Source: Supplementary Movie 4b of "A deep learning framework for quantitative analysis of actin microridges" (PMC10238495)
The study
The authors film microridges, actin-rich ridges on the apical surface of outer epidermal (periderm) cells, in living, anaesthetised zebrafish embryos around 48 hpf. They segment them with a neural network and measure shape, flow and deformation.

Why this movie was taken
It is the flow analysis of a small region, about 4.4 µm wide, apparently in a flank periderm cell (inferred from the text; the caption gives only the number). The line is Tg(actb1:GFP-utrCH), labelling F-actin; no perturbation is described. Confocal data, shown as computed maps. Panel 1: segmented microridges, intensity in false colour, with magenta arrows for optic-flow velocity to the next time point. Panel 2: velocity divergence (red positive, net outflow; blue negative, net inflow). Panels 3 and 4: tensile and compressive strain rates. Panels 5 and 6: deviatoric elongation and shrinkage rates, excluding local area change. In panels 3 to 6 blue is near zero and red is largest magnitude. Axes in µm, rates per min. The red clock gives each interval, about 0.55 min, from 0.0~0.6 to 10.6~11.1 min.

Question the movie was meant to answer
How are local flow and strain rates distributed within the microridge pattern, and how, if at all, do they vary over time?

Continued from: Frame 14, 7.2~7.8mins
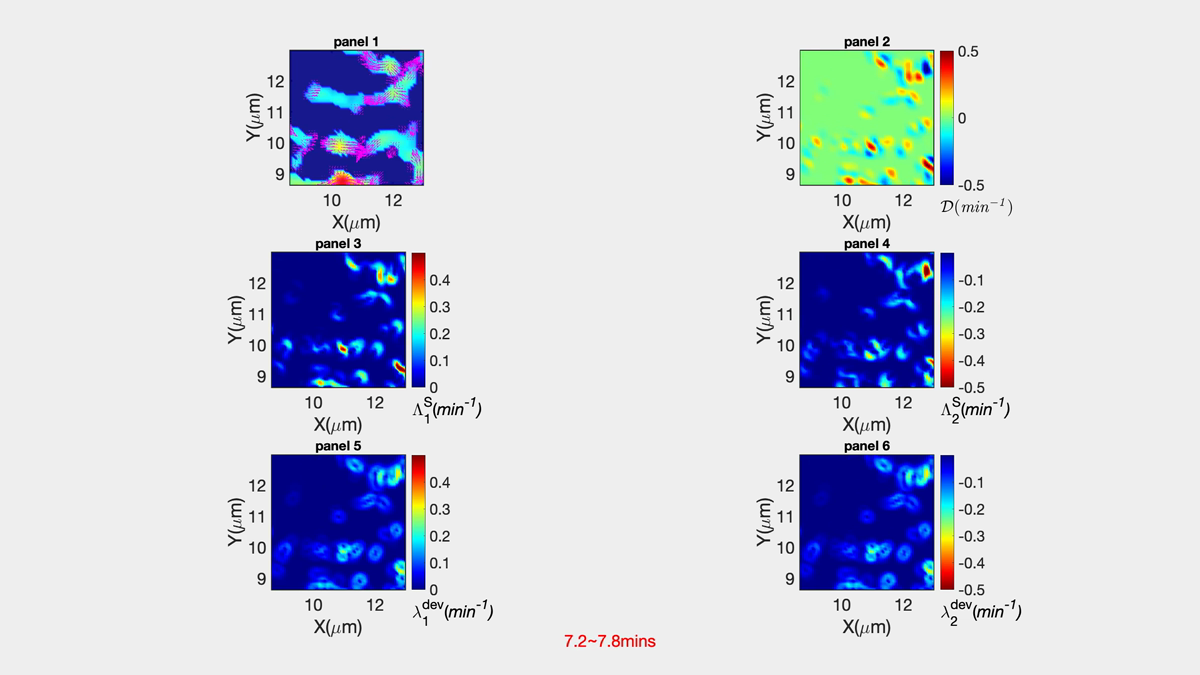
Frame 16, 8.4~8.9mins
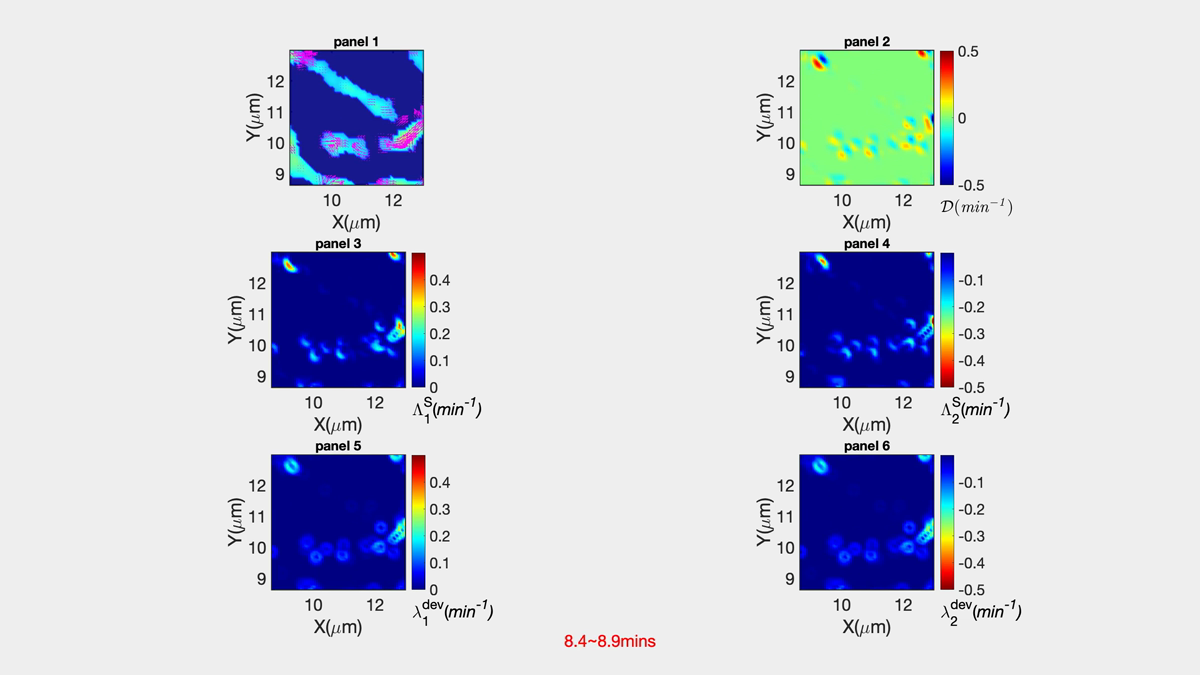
The upper microridge now looks parted from its branch. The patch has been reframed by nearly 2 µm, with a stretch of about a sixth along one axis, but the cell pattern matches the previous time point well, so identities hold: the short segment with the gap is the upper ridge, the diagonal one is the ridge above it, and the ridge along the side and lower border is the lower wall. The segment is separated by about 0.35 µm from the branch it met half a minute ago, and the diagonal ridge ends freely just short of that branch.

The link thinned but may not be fully broken: faint actin across the gap keeps roughly a third of the ridge ends' brightness, down from about 60% when joined. Blur could supply part of that. Actin disassembly or myosin pulling could thin it, and other work shows ridges do merge and break (PMC4309568).

The diagonal ridge is almost still apart from a strong spot near the border. Along the two pieces, paired outflow and inflow accompany strains of mostly 0.1–0.2 per minute, as if actin is readjusting. Stretching rises above 0.3 on the branch by the border, where compression is also strongest and both are less reliable.

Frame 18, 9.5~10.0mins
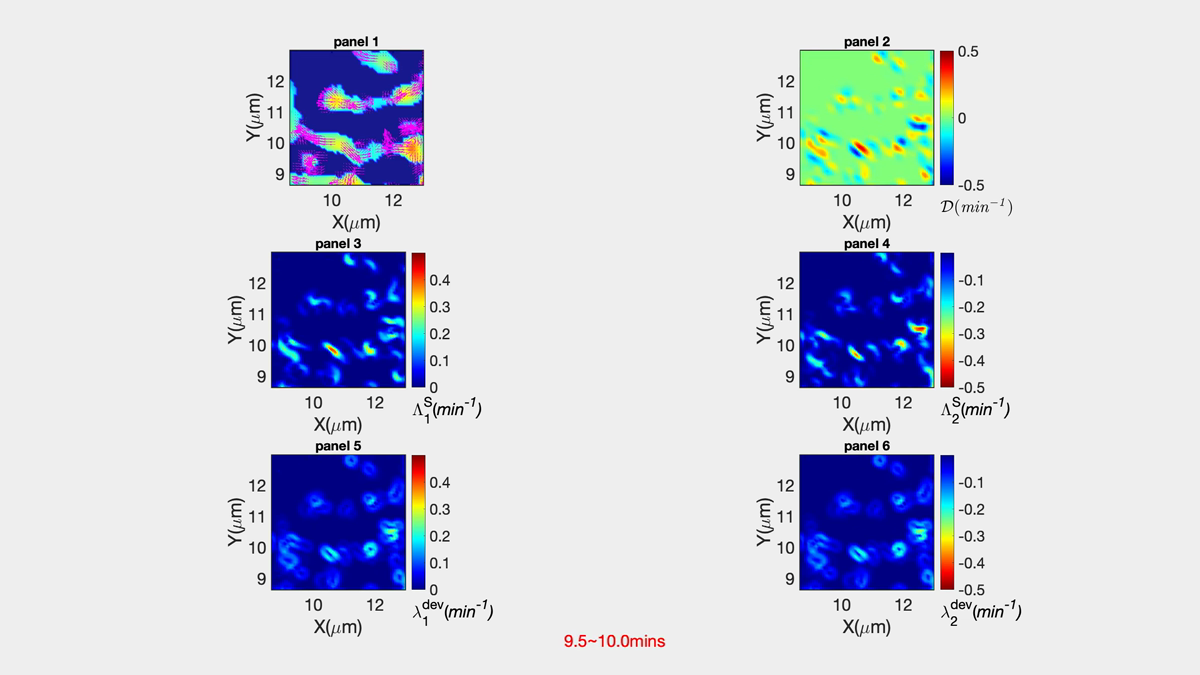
The upper ridge appears linked to its branch again, through a thin actin neck, after being isolated half a minute ago. But the neck is only about 40% as bright as the ends it joins, no brighter than the faint actin that crossed the gap at the two time points before (about 35–65%). So the link probably stayed thin throughout, sometimes falling just below what the segmentation accepts, and I cannot claim a true break followed by repair. The neck itself strains little, so nothing shows strong pulling there. The diagonal ridge still ends freely.

The pattern has also been reframed by about 1.2 µm since the last time point; during this interval the slip is only about 0.3 µm, so its strain is more trustworthy.

Below, the lower ridge forms one continuous wall, although a junction may have lain outside the patch rather than being new. Activity has risen from a few spots to many. The strongest interior one, on this lower wall, pairs outflow with inflow, stretching about 0.4 and compressing about 0.35 per minute, probably as actin shifts between swellings. A small actin fragment near the border compresses at about 0.45, perhaps a peg remodelling, but less reliably.

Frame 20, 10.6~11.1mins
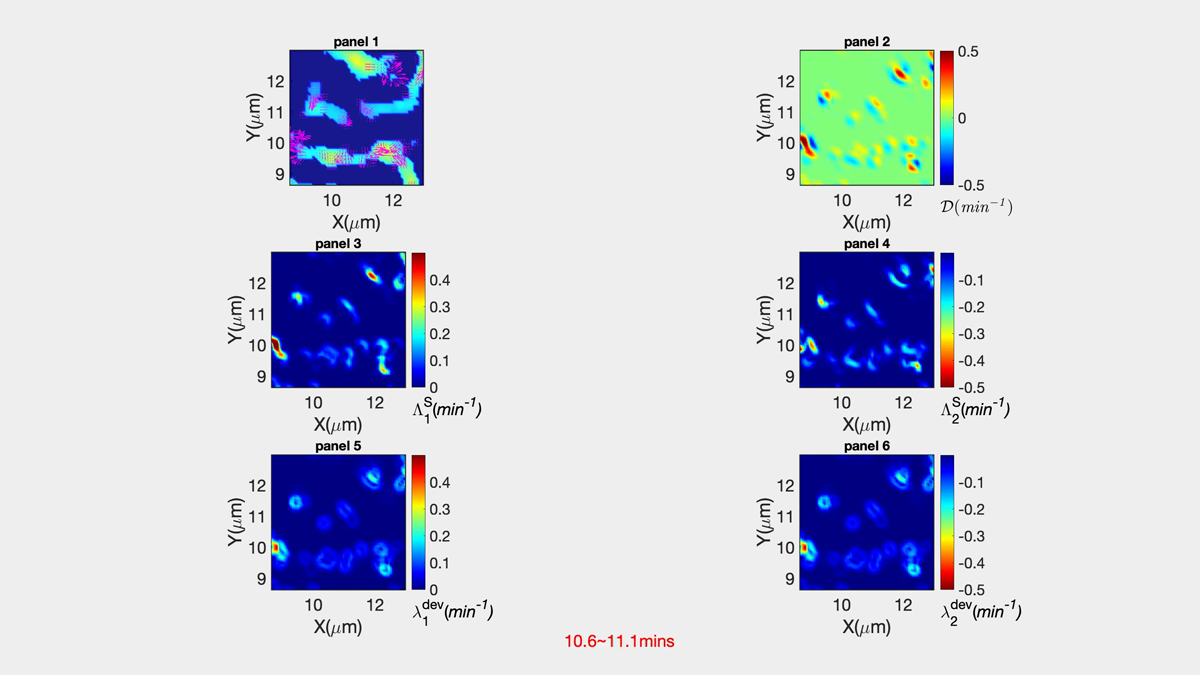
The upper ridge again shows a gap at its weak link, already present one interval earlier and now about 0.4 µm wide. Faint actin still crosses it at about 40% of the ends' brightness, as it did when the two looked joined, so this is best read as one persistently thin link near the detection limit. In the interval before, when the gap was already open, the segment's facing end stretched at about 0.3 per minute with net outflow, so actin there may be pulled or lost. Both facing ends now strain only about 0.1–0.2, and nothing shows them closing.

The lower wall stays continuous, with mostly weak strain along its beads and a spot of 0.3–0.4 at its bend. The upper tip of the ridge above stretches at about 0.4, with outflow beside inflow, suggesting local actin remodelling. The strongest stretch, about 0.5, is at the border and less reliable. The patch slips by about 1 µm during this interval through re-framing, which makes all these values less certain.

The last time point, 11.1 min, matches the one labelled 0.0 min at about 0.8, so the recording probably runs from 5.6 min, through 7.2–11.1, to 0.0–5.0 and then 6.1–6.7. Across these 11 minutes deformation remained focal and fluctuating, often at tips, necks and junctions, and the clock cannot be used to read a trend.

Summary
The periderm cell's F-actin microridges kept their overall layout while strain flickered at small sites along them. In other work, pegs fuse into ridges as myosin II contracts the apical cortex, and established ridges merge and break. Two ridges can be followed. The lower one filled in a faint, pre-existing link (0.0–1.7 min), then beaded and smoothed without breaking to 5.0 and again at 6.1–6.7. The upper one kept a free, knobbed end whose peg hung on a thin neck (2.8–6.7), and at 8.4–11.1 its link to a branch hovered between thin and undetected.

The clock is probably not the true order. The whole-cell pattern at 5.6 min matches 7.2 (correlation about 0.8), not 5.0 or 6.1 (0.4–0.5); 5.0 matches 6.1; and 11.1 matches 0.0. The likely order is 5.6, 7.2–11.1, 0.0–5.0, 6.1, 6.7, as if images were sorted by file name; another movie of the study shows the same misfits. Flow labelled 5.0–5.6, 5.6–6.1 and 6.7–7.2 therefore compares moments about 10 minutes apart. Separately, each image was cropped and stretched to the cell's outline, which moves the patch by 0.1–2.4 µm between true neighbours. Local turnover or myosin pulling could drive the remodelling, but neither was measured.

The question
The movie answers the spatial part better than the temporal one. Measured flow and strain are uneven: outflow and inflow lie side by side in submicrometre spots on ridges, often at tips, necks and junctions, while other stretches are nearly still. Stretching and compression often occur close together, so the patch shows no uniform contraction. In the best-registered intervals, activity ranges from few sites (4.5–5.0) to many (7.2–7.8, 9.5–10.0), with interior peaks of about 0.2–0.45 per minute, so rates do seem to vary over half-minutes. No trend should be read along the clock. Deviatoric rates are usually lower than total strain. Stretching the image by 10–17% in half a minute equals roughly 0.2–0.3 per minute, as large as many measured strains, and quiet maps occur even where the patch moved by a micrometre; single values are uncertain.

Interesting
1. One link on the upper ridge looked open, closed and open again within about 2.5 minutes (8.4–11.1), yet faint actin at about 35–65% of the ends' brightness crossed it throughout. It may be a persistently thin site where actin assembly and loss are nearly balanced, rather than a ridge that breaks and heals. Confidence is moderate that the flicker reflects detection, low for the cause. Faster z-stacks with a membrane marker, with and without Arp2/3 inhibition, would test this.

2. Dense actin did not predict strain: a bright ridge end strained under 0.1 per minute at 0.0–0.6 min, yet the accumulation was gone by 1.1–1.7. Dense sites may be stiff, or turn over without much measurable flow; photoconverted actin in ridges exchanges within minutes (PMC4309568). Confidence is moderate for the mismatch, low for the cause, since the flow also missed a 1 µm shift then. Photobleaching recovery and laser cuts at dense and sparse sites would separate turnover from stiffness.

3. The pattern's swings, as at 2.8–3.3 and 3.9–4.5 min, fit re-framing of the cell rather than cell or embryo travel, because the crop follows the outline and the ridges realign after a simple stretch. Why the visible outline differs is unknown; tilt or focus of the curved surface may contribute. Confidence is high for the re-framing and the shuffled order, low for the source. Restoring the order, registering the uncropped images and repeating the flow analysis would show how much strain remains.

